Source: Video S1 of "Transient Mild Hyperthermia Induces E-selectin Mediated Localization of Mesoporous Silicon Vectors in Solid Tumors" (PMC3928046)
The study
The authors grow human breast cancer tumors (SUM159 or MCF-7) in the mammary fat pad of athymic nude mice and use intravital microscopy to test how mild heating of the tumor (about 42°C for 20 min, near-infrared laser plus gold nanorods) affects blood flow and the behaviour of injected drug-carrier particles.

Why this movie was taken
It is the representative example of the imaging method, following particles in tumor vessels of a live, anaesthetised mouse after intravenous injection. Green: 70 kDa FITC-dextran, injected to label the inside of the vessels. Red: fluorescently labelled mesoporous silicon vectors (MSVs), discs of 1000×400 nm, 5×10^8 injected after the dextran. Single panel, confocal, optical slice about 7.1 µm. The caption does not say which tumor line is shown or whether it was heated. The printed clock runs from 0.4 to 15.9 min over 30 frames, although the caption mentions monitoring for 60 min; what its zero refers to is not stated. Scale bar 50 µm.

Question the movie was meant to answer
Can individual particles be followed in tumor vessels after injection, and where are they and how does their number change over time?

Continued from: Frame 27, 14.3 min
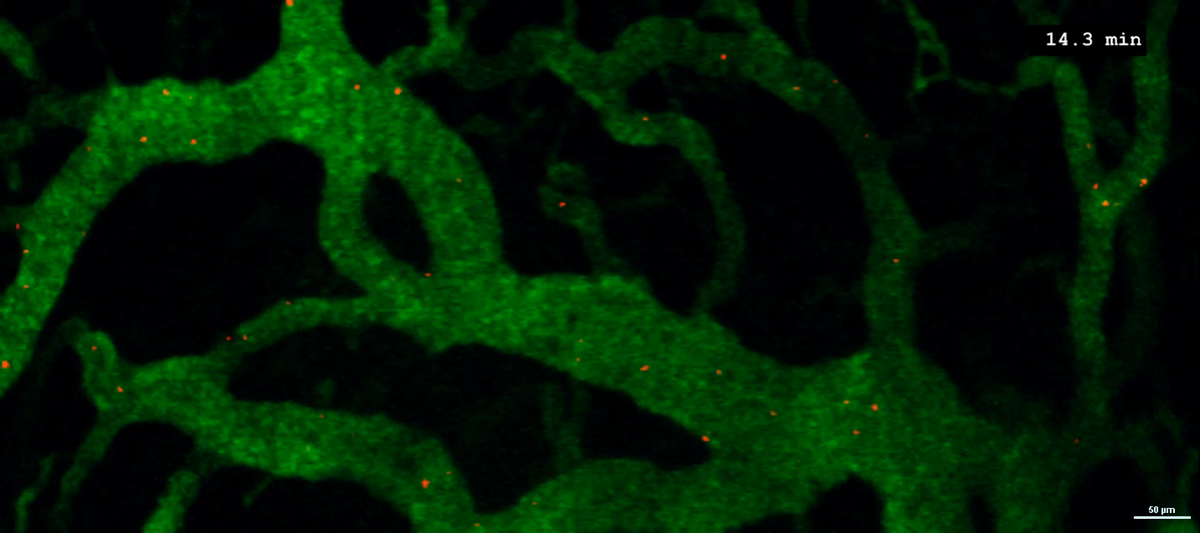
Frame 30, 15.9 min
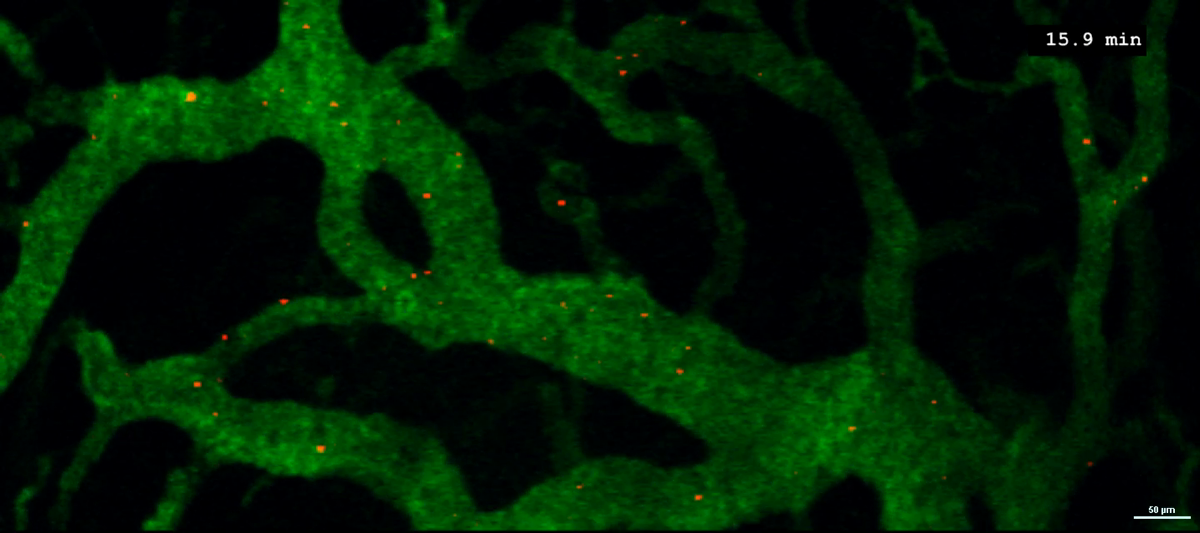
The endothelium, or the narrow vessel itself, holds a small set of MSVs as circulating ones become scarcer. The disc in the hooked branch has kept its place for about ten minutes, and the inner limb of the forked vessel has held a spot within about 5 µm for about nine. The two sites on the thin branch's upper wall, the forked vessel's outer-limb disc and the one at the tissue island's tip also remain. A second disc lies beside that last one at 15.9 min, too late to test for adhesion. The candidate near the fork is weaker, since its spot shifts and fades.

Tissue tips show how reversible retention can be. At the wedge tip a spot enlarges over about a minute, then is gone by 15.9 min, and the disc at the lower tissue tip, in place from 12.2 to 15.4 min, has almost vanished. Slow flow probably gathered discs before they were swept off, although drift through the focal plane could contribute.

Forty to fifty MSVs are detected, about half the number at 2.0 min, so circulating discs are being lost while a few sites accumulate them. No dextran haze has appeared, and nothing visible demonstrates MSV escape into tissue.

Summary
The tumor's blood vessels carry MSVs through branching, tortuous channels and keep a few at particular sites. At 0.4 min FITC-dextran fills the lumens and no MSVs are visible. By 1.0 min blood has delivered about 65 through most of the network, rising to about 85 at 2.0 min. Most change position completely between frames about half a minute apart, so they are circulating. Their number then falls to about half by the end.

Retention develops slowly. A spot near the hooked branch's loop keeps its place from 5.8 to 15.9 min, and one in the forked vessel's inner limb stays within about 5 µm from 6.9 min. Others persist in its outer limb (from 9.1 min), on the thin branch's upper wall and at the tissue island's tip (after about 12 min). Contact at other tissue tips is reversible. Persistent sites account for one or two of about 70 discs at first and up to nine of about 45 late on. Endothelial adhesion, slow flow or wedging could hold them; the frames cannot separate these. Dextran shows no visible haze; measured tissue signal rises by less than 1% of the lumen's, so gross leakage is not seen.

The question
Partly. MSVs are clearly detectable in tumor vessels, and stationary ones can be followed: 5.8, 10.7 and 15.9 min show the hooked-branch spot, and 10.7 and 15.9 min both forked-vessel spots. Circulating MSVs move too far between frames to be tracked, and spots several micrometres wide may be clumps. Nearly all lie inside lumens, mostly in trunks; persistent ones favour narrow branches and a tissue tip.

Detected spots go from none at 0.4 min to 66 at 1.0, peak at 84 at 2.0, and decline to about 60 near 8 min and 40-50 after 14 min. The fall holds at different detection thresholds, while spot brightness and arrested discs persist, so fading dye is an unlikely cause. It fits clearance from blood, by a route not seen here. One thin slice cannot give whole-vessel numbers, nor does it test heating. A companion movie of the same vessels, described as taken after 60 min of circulation, still shows a disc at nearly the same place in the hooked branch, though not necessarily the same disc; the island-tip and inner-limb sites are empty.

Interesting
1. Converging streams at the large junction keep a dextran-rich boundary from 1.0 to 3.7 min; at 4.2 min the junction's centre brightens by half and stays bright. The arching upper vessel loses about half its dextran at the same time and does not recover. A lasting redistribution of inflow or red cells could link the two; focus or hidden branches could contribute. In other tumors, local red-cell flux often changes at least twofold within an hour [PMC2033835]. Moderately sure of the change, unsure of the cause. Labelled red cells and fast line scans would test it.

2. A dextran-excluding body about 18 µm wide becomes clear in the lower-left vessel from 4-5 min and remains to the end, creeping perhaps 15-20 µm while blood and MSVs pass. Adherent leukocytes or a small thrombus are guesses; slow movement argues against a fixed tissue pillar. Its presence is fairly sure. Leukocyte and platelet labels would identify it.

3. MSVs persist in narrow branches and at the island's tip, but come and go at other tips. Local shear may decide whether contact lasts; endothelial adhesion molecules or captured leukocytes could also matter. In simulations, micrometre-sized ellipsoids turn slowly near walls, which favours adhesion [PMC4007071]. Persistence is fairly sure, mechanism speculative. By contrast, apart from a burst at 2.0 min, the filling and emptying of the lower-left vessel is close to what random arrival of few discs would give. Shear mapping, three-dimensional imaging with endothelial and leukocyte labels, and discs with altered surface chemistry would discriminate.

